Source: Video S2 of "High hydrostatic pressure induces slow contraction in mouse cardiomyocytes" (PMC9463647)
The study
The authors isolate ventricular cardiomyocytes enzymatically from the hearts of adult male C57BL/6J mice, place them in a pressure chamber on a high-pressure microscope, and examine cell shape, sarcomere length and intracellular calcium under megapascal-level hydrostatic pressure.

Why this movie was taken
It belongs to a set of recordings of live cells at 0.1 (ambient), 5, 10 or 20 MPa. This file is probably the 5 MPa one; no pressure label is printed, so the ambient control cannot be fully excluded. A single panel shows a cardiomyocyte in normal Tyrode solution at room temperature (23–25°C), with no electrical stimulation described. The imaging is transmitted light (the paper says bright-field, 40× objective), without fluorescent markers; grey levels carry no calcium signal. 1 frame per second, clock from 00:00 to 03:00 (min:s), 181 frames, played at 25× speed. Scale bar 20 µm.

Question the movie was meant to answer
Do the length, width and general morphology of the cardiomyocyte change over three minutes at this pressure, and if so, how and when?

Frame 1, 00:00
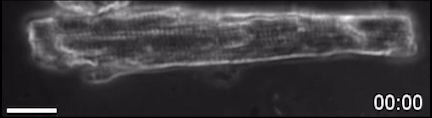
A single ventricular cardiomyocyte, freed from its neighbours by enzymes, lies relaxed: it is a long rod, roughly 155 µm by 20 µm at mid-length, with squared, stepped ends where intercalated discs once joined it to other cells. Fine cross-striations run through much of its interior, showing myofibrils whose sarcomeres are still in register; the lengthwise streaks between them are probably rows of mitochondria and myofibril borders. The straight flanks and absence of membrane blebs along most of the surface argue against the hypercontracture of a calcium-overloaded cell, although one lower corner bulges slightly and may be a torn branch or old damage.

In such cells, an action potential normally opens L-type calcium channels, the sarcoplasmic reticulum releases more calcium, and troponin lets myosin pull on actin; SERCA and sodium-calcium exchange then restore rest, while titin helps recoil the sarcomeres. With no pacing described, this cell should stay quiet unless it releases calcium spontaneously.

The experiment asks whether megapascal pressure, acting equally from all sides, disturbs that rest. Water and protein compress very little, so any substantial shortening would point to cross-bridge activity rather than squeezing. Calcium itself is not reported here, and one frame cannot show whether pressure has already acted.

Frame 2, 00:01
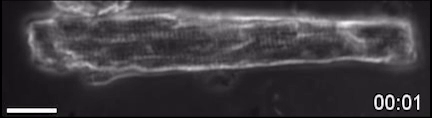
The cell is still mechanically quiet. Its two ends stay about 155 µm apart, and cross-striations persist along the middle with no local band of bunched sarcomeres. That argues against sustained cross-bridge shortening so far. The flanks look about 1 µm farther apart at mid-length, but without shortening this is more likely the cell rolling or a different depth coming into focus than active thickening. A calcium wave, which in other myocytes travels at roughly 50–100 µm/s (PMC8706945), would be expected to leave a band of contraction somewhere along the cell if caught in passage; none is visible here. A full twitch, lasting a few hundred milliseconds, could still fall between frames taken one second apart.

The narrower end swings sideways by about 3 µm, away from the object at the broad end, while the broad end moves less than 1 µm. Both flanks move together and debris on the chamber floor stays in place, so the cell is pivoting on a loose attachment; it is neither being carried by the whole chamber nor bending by its own force. Pressurization might stir the solution enough to cause this, but the frames cannot establish that.

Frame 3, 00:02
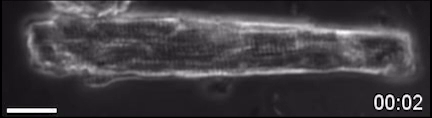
The myocyte remains mechanically at rest while its narrow end swings farther, by roughly 4–5 µm. The broad end follows by only about 1 µm and mid-cell by something over half as much as the tip, with both flanks shifting together. That gradient is what a nearly rigid rod does when it turns a couple of degrees about one end, and it supports the earlier pivot reading. The broad end is probably held by adhesion to the chamber floor or by the object against its flank, while solution flow pushes the free end. One-sided myofibril shortening should instead curve the cell, yet its flanks stay nearly straight.

End-to-end length holds within about 1 µm, and striations remain in register, clearest toward the narrower half, so there is no sign of sustained cross-bridge activity. The outline looks about 1 µm wider again, and the oblique streak near the narrow end breaks into diffuse patches. Because nothing shortens, both changes probably come from the cell rolling through focus rather than from myofibrils thickening or reorganizing.

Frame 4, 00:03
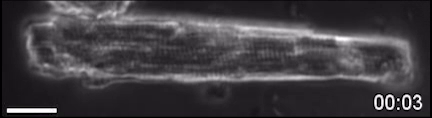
The myocyte remains relaxed and keeps turning about its broad end, though this step looks smaller: the narrow end moves about 3 µm in the same direction, mid-cell about half that, and the broad end about 0.7 µm. Near the narrow end both flanks and the granular cytoplasm between them travel together, so that region is neither thinning nor contracting. End-to-end length holds within about 1 µm, and striations stay in register through the middle, leaving no sign of sustained cross-bridge shortening or a contraction band.

Debris on the chamber floor barely moves, which makes whole-chamber movement unlikely as the cause. The neighbouring object appears to shift by about half a micrometre along with the broad end, so the two may be stuck together and pushed as a pair. A particle beside mid-cell moves as far as the flank next to it and probably adheres to it, so it is not a separate sign of flow; local flow acting on a loosely held cell remains the most probable cause. The small fold at the lower corner looks shorter, probably because the cell's flank rotated toward it; this does not show blebbing.

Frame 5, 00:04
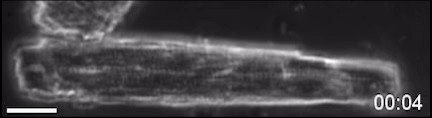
The myocyte stays relaxed while the whole field shifts past it: debris on the chamber floor jumps about 8 µm, so the chamber or stage has moved, whether by recentring or by pressure loading. Both ends of the cell move about 10–11 µm in the same direction and the neighbour a little less, so the cells are also carried 1–3 µm relative to the floor. Unlike the earlier swing, this step has little gradient along the cell, so turning has slowed or stopped. Chamber movement does not explain the earlier pivot, during which the floor debris held still.

The distance between the two ends is unchanged, giving no evidence of net cross-bridge shortening or of measurable squeezing. The flanks look wider again, by up to 2 µm in places, but they are also blurred. Width rising without any loss of length fits roll and defocus better than contraction. The striations look fainter for the same reason; where they remain visible toward the narrower half, they are still in register.

The shift exposes more of the neighbouring object, a broad granular body that is probably another cell. It lies against the broad end, supporting the idea that contact there helped restrain the myocyte as it pivoted.

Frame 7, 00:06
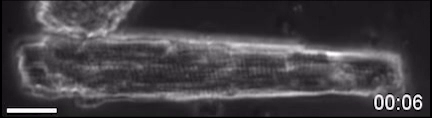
The relaxed myocyte holds nearly still from 00:04 to 00:05, then swings again by 00:06. Its narrow end moves about 3 µm toward the neighbouring cell's side, the broad end a little over 1 µm, and the neighbour somewhat less than 1 µm, while debris on the chamber floor hardly moves in that direction. The cell is therefore turning back, this time with the neighbour shifting slightly beside it, and this is not another chamber jump. The corner fold, partly covered during the earlier swing, is exposed again. A reversal fits a transient local flow or the springing back of a loosely held cell better than steady flow in one direction.

End-to-end length stays near 153 µm. The flank away from the neighbour moves slightly more than the opposite flank, and the internal streaks change, so the cell probably also rolls or tilts a little; any apparent narrowing is not active shortening, and length does not rise as it would if the cell were relaxing from one. Striations look sharper along the middle as focus shifts, and remain evenly in register with no contraction band.

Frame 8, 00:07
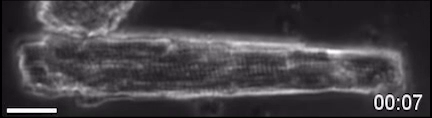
The myocyte stays relaxed and keeps turning back about its broad end, but more slowly: the narrow end moves only about 1 µm farther toward the neighbouring cell's side, against about 3 µm over the previous interval, while the broad end and the neighbour hardly move. The swing is therefore dying down, as expected if a weak flow is fading or the cell's attachments are reaching a new resting position; the frames cannot separate these.

Near the narrow end, both flanks and the granular cytoplasm between them travel together by nearly the same amount. The cell body is thus carried passively, with no measurable thickening, and the slight rolling suggested earlier does not clearly continue. End-to-end length remains near 153 µm and the mid-cell striations stay in register, so there is still no sign of sustained cross-bridge shortening or a local contraction band.

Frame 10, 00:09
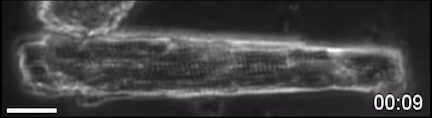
The myocyte stays relaxed, and its passive swing is slowing steadily. The narrow end drifts about 0.9 µm farther toward the neighbouring cell's side, roughly 0.6 µm of it in the first second, while the broad end and the neighbour move only about 0.2–0.3 µm. Both flanks and the granular cytoplasm between them shift together, so this is the tail of the same pivot rather than thickening or bending. The decay fits a weak flow dying away or the cell's loose attachments settling, and still does not separate the two.

With the cell moving less, its resting shape is easier to judge. End-to-end length remains about 152–153 µm, width is unchanged, and the mid-cell striations keep their register across all three seconds. The myofibrils therefore show no sustained cross-bridge shortening and no local contraction band, although a brief twitch between frames remains possible. If pressure is already applied, it has not visibly activated the contractile machinery so far.

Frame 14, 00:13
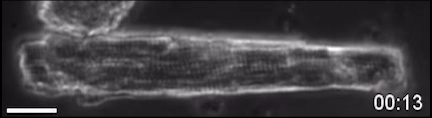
The myocyte is at rest as a contractile machine, and as a body it is now turning only slowly. Its narrow end creeps about 0.3 µm toward the neighbour's side in four seconds, while the broad end and the neighbouring cell move about 0.1 µm, so the pivot has slowed to less than a tenth of a micrometre per second without clearly stopping. Length stays near 153 µm and width is unchanged.

The mid-cell sarcomeres remain in register in every second of this interval, with no contraction band. At roughly 100 µm/s, near the upper end of speeds reported for other myocytes (PMC8706945), a calcium wave crossing the whole cell would take about 1.5 s and should be caught at least once, so a full-length contractile wave is unlikely here. A smaller release too weak to shorten sarcomeres would go unseen. Probably calcium removal is keeping cytosolic calcium below the level that activates cross-bridges.

The dim lobe at the narrow tip and the fold near the broad end keep their outlines, which argues against growing blebs.

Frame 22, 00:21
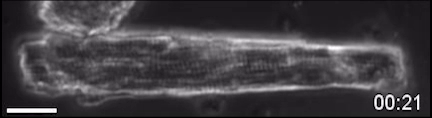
The myocyte stays mechanically relaxed for another eight seconds, with no change in shape, while its narrow end keeps creeping toward the neighbour's side by about 0.6 µm. Both flanks move together and the displacement falls steadily to near zero at the broad end, so this is slow passive turning. Length stays near 153 µm to within about 0.5 µm. Averaged along the cell, any sarcomere shortening is therefore below roughly 0.3%, or about 6 nm per sarcomere at the striation spacing of about 1.9–2.0 µm. That argues against a slow, creeping contracture as well as the local bands sought earlier; mid-cell striations also remain in register.

Staying relaxed is an active state: ATP must keep detaching myosin from actin and powering calcium removal, so this cell probably still has adequate energy. If 5 MPa is already applied, water-like compressibility predicts only about 0.1 µm of passive shortening, too little to see here. Stable length thus argues against a contractile response but cannot show whether pressure is on. The pale lobe at the narrow tip neither swells nor retracts, giving no sign of progressive membrane damage.

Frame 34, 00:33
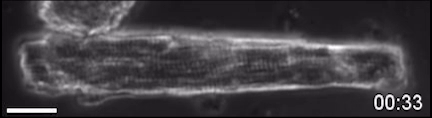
The myocyte stays mechanically relaxed for another twelve seconds. Its length remains near 153 µm within measurement error, its width is unchanged, and the mid-cell striations stay in register, with no contraction band in any recorded second.

The smoothness of the narrow end's motion adds something new. That end is only loosely held and still creeps toward the neighbour's side, by about 0.3–0.4 µm here, but it does so gradually, without jumps. A vigorous twitch between frames would probably have kicked it out of line. Frequent spontaneous beating is therefore unlikely, although an isolated weak twitch with full recoil could still be missed. Underneath, the sarcoplasmic reticulum is probably not releasing enough calcium to recruit cross-bridges along the cell.

The pale lobe at the narrow tip and the fold near the broad end keep their outlines, with only slight contrast flicker, so the surface membrane shows no progressive swelling or blebbing.

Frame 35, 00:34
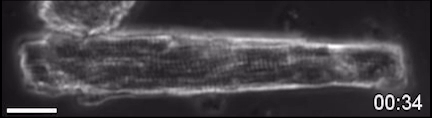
The myocyte stays relaxed but makes a small, abrupt turn within this one second. The narrow end steps about 0.4 µm toward the neighbouring cell's side, mid-cell about half as far, while the broad end and the neighbour do not move. Both flanks, the tip granules and the pale lobe shift together. This one-second step equals about as much turning as the previous twelve seconds of creep, so it is a real movement of the loosely held end and not part of the smooth drift.

The tip does not draw back toward the broad end, which is what sarcomere shortening would do: length remains near 153 µm and the mid-cell striations are still in register. A slipping contact with the chamber floor, or a brief push from moving solution, would explain the step. A twitch that fully recovered between the two frames could also have jolted the free end; nothing here shows one, but it cannot be excluded. The lobe keeps its outline, giving no sign of membrane swelling.

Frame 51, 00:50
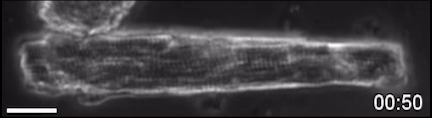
The myocyte stays mechanically relaxed for another sixteen seconds. Its ends remain about 153 µm apart within measurement error, its width is unchanged, and the mid-cell striations stay in register. After the step at 00:34 the narrow end keeps turning the same way, by about 0.5 µm more, fastest in the first seconds and then slowing. That decay looks like a loosely attached rod settling to a new position after a slip or a small push, with the broad end still acting as the pivot.

Lasting length also bears on slower processes. A steady calcium leak across the surface membrane or from the sarcoplasmic reticulum, if it outpaced SERCA and sodium-calcium exchange, would be expected to draw the ends together gradually over many seconds. No such trend appears, so calcium entry and removal are probably balanced below the level that recruits many cross-bridges, leaving titin and the other passive structures to set the resting length. A small calcium rise below that level would go unseen.

The pale lobe at the narrow tip neither grows nor retracts, so there is still no sign of swelling or blebbing.

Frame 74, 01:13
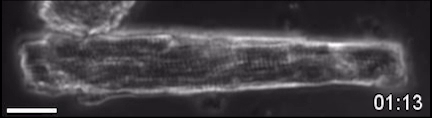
The myocyte stays at mechanical rest for another 23 seconds, with no visible change in form. Its ends remain about 153 µm apart within measurement error, and the mid-cell striations keep their register at each moment seen. The loosely held narrow end creeps only about 0.2 µm farther toward the neighbour's side, so the turning has nearly died away. A brief wave or weak twitch with full recoil could still fall between the moments compared.

The steady width also bears on cell volume. In other work, ventricular myocytes that take up water widen more than they lengthen. Here the flanks hold their spacing to within roughly 0.5 µm, so large swelling or shrinkage is unlikely, although depth is not visible and a change of a few percent would be missed. The sodium pump and a still-tight surface membrane are probably keeping ions and water in balance. The pale lobe at the narrow tip keeps its outline, which makes it more likely to be an old feature of isolation than a growing bleb.

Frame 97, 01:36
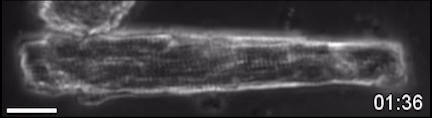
The myocyte stays at mechanical rest for another 23 seconds, with no visible change in form. Its ends remain about 153 µm apart and its flanks keep their spacing within measurement error. The mid-cell striations stay in register at each moment seen, and the granules and pale lobe at the narrow tip keep their positions relative to each other. The neighbouring cell also keeps its outline where it touches the broad end, so neither cell is visibly pulling on or pushing the other.

This prolonged rest has a limit as evidence. It fits a cell with enough ATP to avoid rigor and with calcium held below the level that recruits many cross-bridges, but without a stimulus it cannot show whether the cell is still excitable. Pressure could have altered its calcium channels or the calcium sensitivity of its myofilaments without any visible effect while resting calcium stays low. Brief, fully reversed twitches could still be missed.

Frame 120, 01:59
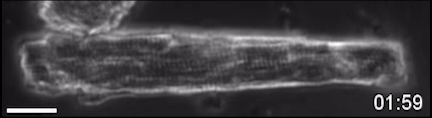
The myocyte stays at mechanical rest for another 23 seconds, with no visible change in form. Its ends remain about 153 µm apart, its width is steady within measurement error, and the mid-cell striations stay in register at each moment seen.

Internal landmarks add a regional check: the notch along the flank near the neighbouring cell, the oblique mid-cell streak and the granules at the narrow tip keep their distances from one another. One group of sarcomeres is therefore not visibly shortening while another stretches to hide it within an unchanged total length. Resting tension is probably balanced along the myofibrils, with few cross-bridges attached and titin and other passive structures setting sarcomere length.

The pale lobe at the tip keeps its outline, so the membrane still shows no progressive blebbing. Brief, fully reversed twitches could still be missed.

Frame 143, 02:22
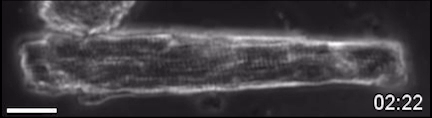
The myocyte stays at mechanical rest for another 23 seconds, with no visible change in form. Its ends remain about 153 µm apart, its width is steady within measurement error, and the tip granules and pale lobe keep their outlines apart from slight contrast flicker.

The persistent mid-cell striations also bear on structure. In other cells, pressures of tens of megapascals can depolymerize microtubules and disturb actin filaments by weakening contacts between subunits. Here the sarcomeres stay in register at each moment seen, so if the cell is at 5 MPa, that load is not visibly disrupting the myofibril lattice within about two minutes. Actin filaments in sarcomeres are capped and cross-linked at Z-discs, which probably makes them more stable than free filaments. Microtubules cannot be resolved, so their loss would go unseen. Brief, fully reversed twitches could still be missed.

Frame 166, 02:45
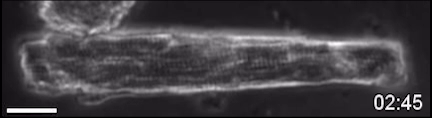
The myocyte stays at mechanical rest for another 23 seconds, with no visible change in form. Its ends remain about 153 µm apart, its width holds within measurement error, and the mid-cell striations stay in register at each moment seen. The pale lobe and granules at the narrow tip differ only by slight contrast flicker, so there is still no membrane blebbing.

The rest now argues against two routes to slow contraction. Pressure could raise calcium, or it could act directly on the thin filament or myosin, since work on muscle fibres shows that pressure shifts the balance of actomyosin binding steps. Either route, if strong and sustained, should have drawn the ends together by now. If the cell is at 5 MPa, that load is probably too small to push many cross-bridges into force-bearing states. An ambient cell would look the same, and brief, fully reversed twitches could still be missed.

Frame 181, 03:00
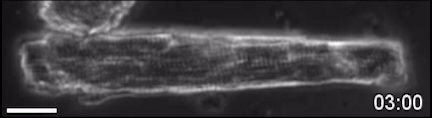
The myocyte ends the recording relaxed and unchanged in form. Over these last 15 seconds its ends stay about 153 µm apart, its width holds within measurement error, and the mid-cell striations remain in register. The pale lobe at the narrow tip shows only slight contrast flicker, so there is no late blebbing.

Over the three minutes, the clear movements were all passive: the early pivot and its reversal, the whole-field shift, the small step at 00:34, and a slowing creep of the narrow end that adds about 2 µm between 00:21 and now. Measured between the same landmarks near the two ends, the cell is at most about 0.5 µm shorter than in the first seconds, under 0.4%. Tilt, focus and edge placement could cause that, so it is not evidence of contraction, though a very slight shortening cannot be excluded.

If this is the 5 MPa cell, its calcium handling and cross-bridge cycle probably tolerate that load at rest, at least for this long. A single unstimulated cell cannot show whether twitch force, calcium sensitivity or excitability changed, or whether higher pressure would cross a threshold for contraction.

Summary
This ventricular myocyte stays long when cytosolic calcium is too low to let many cross-bridges attach; ATP keeps myosin detaching and powers calcium removal, while titin helps set resting length. From 00:00 to 00:04 the relaxed rod swings its narrow end about 11 µm about its broad end, beside a probable neighbouring cell, while debris on the chamber floor holds still. At 00:04 the whole field jumps about 8 µm. The narrow end then swings back, mostly by about 00:09, and keeps creeping toward the neighbour's side, with a distinct 0.4 µm step at 00:34 and about 2 µm in all between 00:21 and 03:00. Both flanks move together, so all of this is turning, not contraction.

The cell never visibly shortens: its ends remain about 153–155 µm apart, mid-cell striations keep a spacing near 1.9–2.0 µm, and no contraction band or growing bleb appears in any second. Calcium was not reported, so quiet calcium handling is inferred only from the absence of contraction.

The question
Length and general morphology change very little over three minutes. Between the same landmarks the cell loses at most about 0.5 µm, under 0.4%, most safely read as no measurable change. In the study's ambient recording the cell lengthens by about 1 µm over the same time. In a companion recording, probably 10 MPa, the cell shortens by roughly 3%, with more than half of that in the first five seconds; the same measurement finds that plainly, so a response of that size would not have been missed here. The authors describe slow shortening at 5–20 MPa, and in this cell any such response is at the edge of detection.

The outline looks about 2–3 µm wider at mid-cell by 00:04 than at 00:00, eases by about 1 µm by 00:07, and then holds near 20–22 µm. Length does not fall as width rises, so roll and focus are more likely than true widening.

The movie answers the question for this cell's resting outline, but only partly for pressure. Load and onset are not printed. The ambient recording shows no early swing or jump, whereas both higher-pressure companions are disturbed within the first five seconds, so the early motion here probably accompanies pressurization. Fully reversed twitches could fall between frames.

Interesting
First, the narrow end swings, reverses and then creeps while the broad end moves far less. Contact with the neighbour or local adhesion may anchor it, and solution stirred by pressurization may push it. The particle beside mid-cell moves exactly with the flank and is probably stuck to it, so it does not prove flow. I am confident of the pivot, unsure of its cause. Tracer beads and isolated cells, with pressure logged, would test this.

Second, apparent width changes early without matching shortening, probably because a flattened cell rolls. Moderate confidence. Confocal stacks of membrane-labelled cells would separate roll from a volume change.

Third, this cell hardly shortens where the companion cells at higher pressure do. In skeletal muscle fibres, resting force is insensitive to pressure up to 10 MPa while submaximal contractions are strengthened (PMC10003533). A cell with almost no attached cross-bridges may therefore have little for 5 MPa to amplify. This is a guess. Stepping one cell through 5, 10 and 20 MPa, with a calcium indicator and a myosin inhibitor, would test it.

